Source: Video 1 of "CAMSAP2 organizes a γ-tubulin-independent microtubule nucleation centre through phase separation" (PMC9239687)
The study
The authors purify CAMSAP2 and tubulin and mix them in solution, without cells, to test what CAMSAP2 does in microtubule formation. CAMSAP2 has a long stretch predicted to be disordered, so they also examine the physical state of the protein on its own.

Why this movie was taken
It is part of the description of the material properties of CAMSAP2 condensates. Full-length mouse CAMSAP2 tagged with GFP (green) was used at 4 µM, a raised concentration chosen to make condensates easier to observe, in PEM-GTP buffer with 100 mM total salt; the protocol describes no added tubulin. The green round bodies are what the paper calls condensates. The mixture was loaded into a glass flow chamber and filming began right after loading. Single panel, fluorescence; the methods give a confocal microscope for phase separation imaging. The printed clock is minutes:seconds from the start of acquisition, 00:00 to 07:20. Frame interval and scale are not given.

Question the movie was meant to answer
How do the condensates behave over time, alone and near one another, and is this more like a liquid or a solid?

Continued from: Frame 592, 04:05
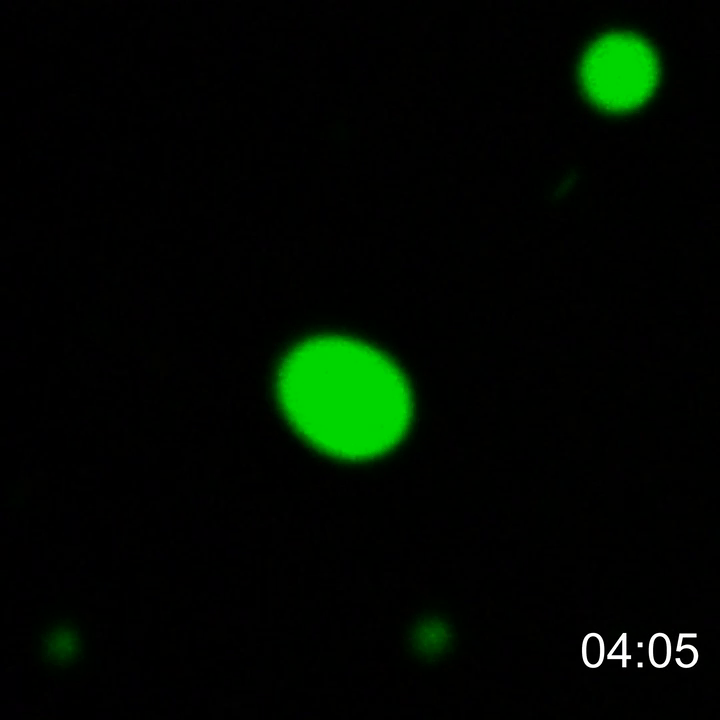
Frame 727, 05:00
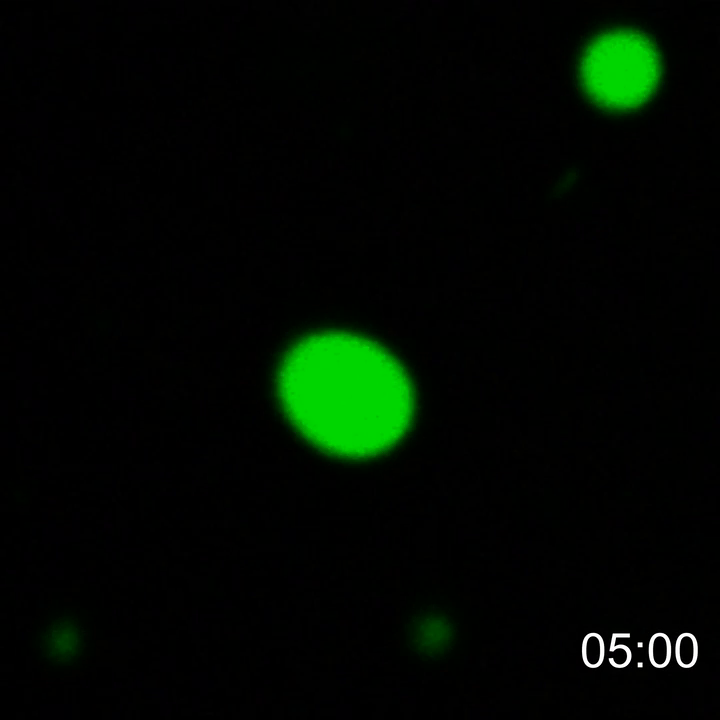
The merged CAMSAP2 droplet is still rounding up, more slowly: over these 55 seconds its flanks filled slightly, taking its length from about 1.23 to 1.20 times its width. The step is small but steady over successive time points and larger than the scatter between them. The isolated condensate kept its circular outline and mean size, although edges continue to soften. The two small bodies kept fading, which could be focus drift or loss of protein.

The slowing adds a caution. A simple viscous droplet near roundness should lose a similar fraction of its remaining elongation in each equal interval. This one lost about a quarter between 02:10 and 03:05, under a fifth in the next minute and about an eighth now. A shrinking driving pressure alone is therefore probably an incomplete explanation. Its edge may be dragging or partly pinned where it wets the glass, or CAMSAP2 contacts may be strengthening as the condensate ages; the frames cannot separate these. The protein still flows, but apparently less readily than before.

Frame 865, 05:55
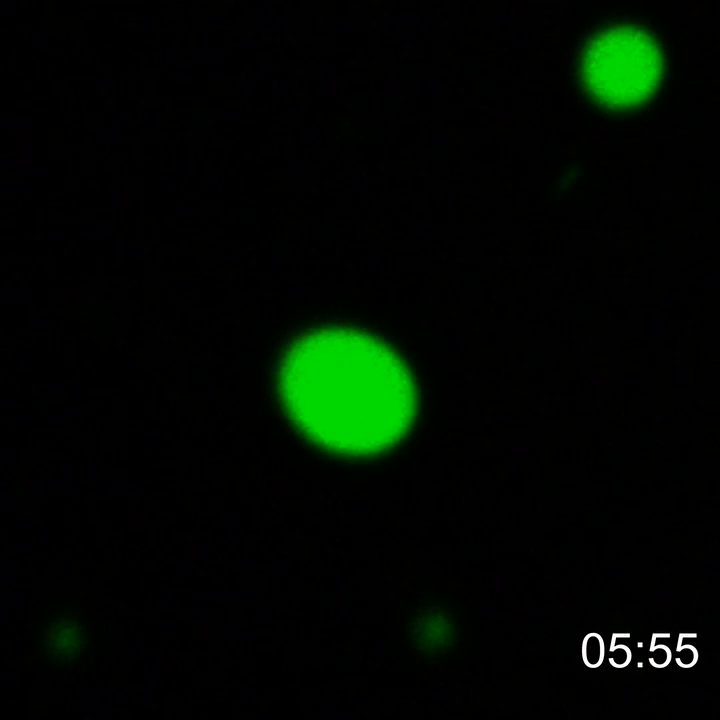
The merged CAMSAP2 droplet has barely rounded up further: over these 55 seconds it stayed a smooth oval, its length going only from about 1.20 to 1.19 times its width, close to the scatter between time points. Its small shift was shared by the isolated condensate and the dimmer bodies. This is the slowest interval so far, and it strengthens the earlier caution that a weakening driving pressure alone does not explain the remaining elongation. Either the droplet's edge is probably dragging or pinned where it wets the glass, or CAMSAP2 contacts are exchanging more slowly as the condensate ages. The isolated condensate cannot separate these, because it was already round and has no shape left to relax.

The large bodies kept their mean size, so they show no net growth here, while the small bodies faded further. The slightly grainier signal and softer edges of the large bodies probably reflect bleaching or slow focus drift, rather than internal restructuring. One slow interval does not prove that flow has ended.

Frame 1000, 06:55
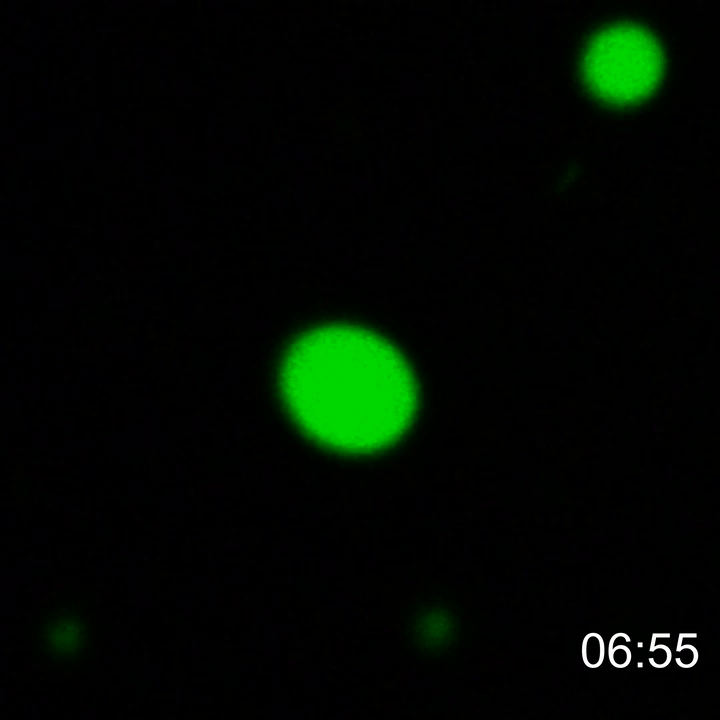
The merged CAMSAP2 droplet is still creeping toward a circle: over this minute its length fell from about 1.19 to 1.17 times its width, through a slight broadening across its short axis. The edges of all the large bodies softened, and the isolated condensate's faint outer rim widened, so a slow focus change is present. It does not account for the rounding, because the droplet became rounder at the inner and the outer part of its edge, while the isolated condensate kept its mean width and shape.

The barely changing interval before this one was therefore not an arrest. CAMSAP2 contacts probably still rearrange, but far more slowly than in the flow that erased the waist within about two minutes. A firmly fixed edge or a fully set network would not give this motion; friction where the droplet wets the glass, or contacts that strengthen with age, could still make it slow. Outline alone cannot tell these apart; bleaching part of the droplet and watching for GFP recovery, or seeing two aged condensates meet, could. The early fusion remains the strong evidence for liquid-like behaviour.

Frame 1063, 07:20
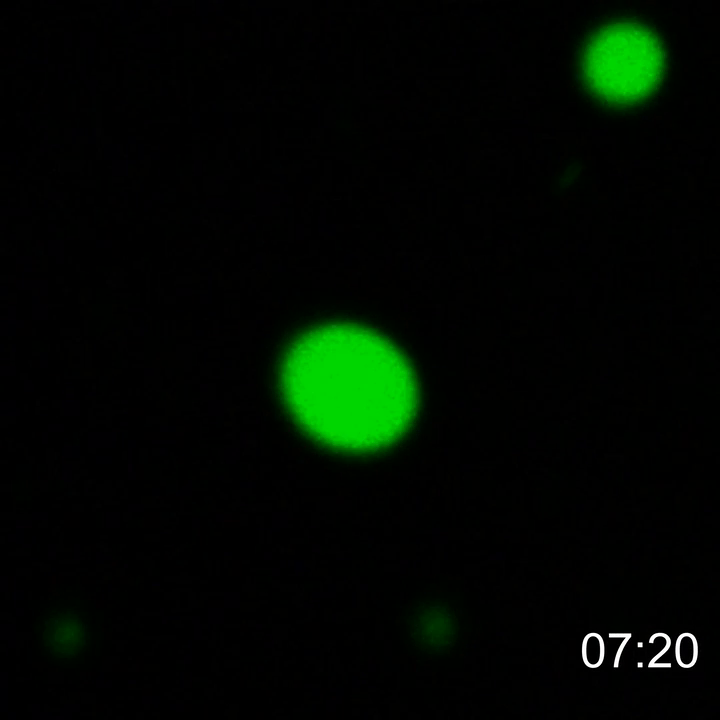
The merged CAMSAP2 droplet has not measurably rounded further over these last 25 seconds: it ends the recording as a smooth oval, about 1.16 times as long as wide, and its tiny shift is shared by the isolated condensate, which stays round. So short an interval adds little to the slow rounding seen since 05:00, when the ratio was about 1.20, and it does not separate friction or pinning at the glass from CAMSAP2 contacts that strengthen with age.

Taken as a whole, the movie answers the question mostly in favour of a liquid. Two condensates that met became one body, lost their waist within about two minutes and kept rounding ever more slowly, which needs CAMSAP2 contacts to break and re-form throughout the droplet. The incomplete rounding suggests a viscous liquid, possibly one that is adhering or stiffening. This rests on a single fusion. The isolated condensate shows that one left alone stays round and whole; it became about 6% wider over the first three minutes, then changed little apart from a softening edge.

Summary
CAMSAP2-GFP, with no tubulin added, collects into dense round condensates, probably held by many weak contacts among its disordered and coiled-coil regions. At 00:00 two large neighbours were separated by a dim seam. They closed it by 00:05–00:10, and the neck then widened at every time point while the centres drew together; by 00:20 its notches were rounding. Surface tension probably pulled protein into this neck: the pair was pear-shaped at 01:15, egg-shaped without a waist by 02:10, and oval at 04:05.

Rounding continued but slowed. The ratio of length to width was about 1.38 at 02:10, 1.23 at 04:05, 1.20 at 05:00 and 1.16 at 07:20, while the isolated condensate stayed near 1.02. The fraction of remaining elongation lost per minute also fell, so one constant relaxation rate does not describe the movie. The isolated condensate widened by about 6% over the first three minutes and then changed little apart from a softening edge, while the two small bodies became fainter and more diffuse. Spreading, growth or focus drift could contribute.

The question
The movie answers mostly, but not completely, in favour of a viscous liquid. Near one another, two condensates joined (00:00, 00:10, 00:20), lost their waist (01:15, 02:10) and became one smooth, increasingly round body (04:05, 07:20). Solid particles would have stayed a doublet. CAMSAP2 contacts must therefore rearrange throughout the body. Alone, a condensate stays round, without splitting or dissolving, which fits a liquid but does not prove it. The paper's photobleaching movie (Video 2) agrees: a bleached spot inside a condensate partly refills over many minutes, so the protein is mobile but slow.

Incomplete rounding after seven minutes leaves open high viscosity, adhesion to glass or gradual stiffening. In simulations, contacts that strengthen faster than droplets fuse leave elongated bodies (PMC8924231). This is one fusion without a scale, so neither viscosity nor surface tension can be calculated.

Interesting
First, the merged body ends up covering about 35% more area than the two original outlines together, whereas two spheres fusing at fixed volume should cover about 20% less. The isolated condensate gained at most about 14%. The merged body may have flattened by wetting the glass, as condensates of another microtubule-binding protein, MAP65, do on untreated glass (PMC10367440). I am moderately unsure, because clipping and focus drift also widen outlines. Z-stacks on passivated and untreated glass would test this.

Second, the small condensates lost about half to two thirds of their signal as the large ones widened. Protein might pass from small to large through the buffer (Ostwald ripening), but these two look too small to supply the widening, and they broadened as they faded, which fits focus drift better. Uniform bleaching alone is unlikely, because a faint streak nearby did not fade in the first three minutes. Confidence in ripening is low. Volume measurements from unsaturated z-stacks, with bleaching controls, would decide.

Third, that faint, short, straight streak of GFP near the isolated condensate persists throughout and drifts with the condensates. It could be a CAMSAP2 aggregate on the glass or, speculatively, protein on a filament from trace co-purified tubulin. Confidence in its identity is very low. Tubulin immunoblotting, labelled-tubulin imaging or electron microscopy would test this.

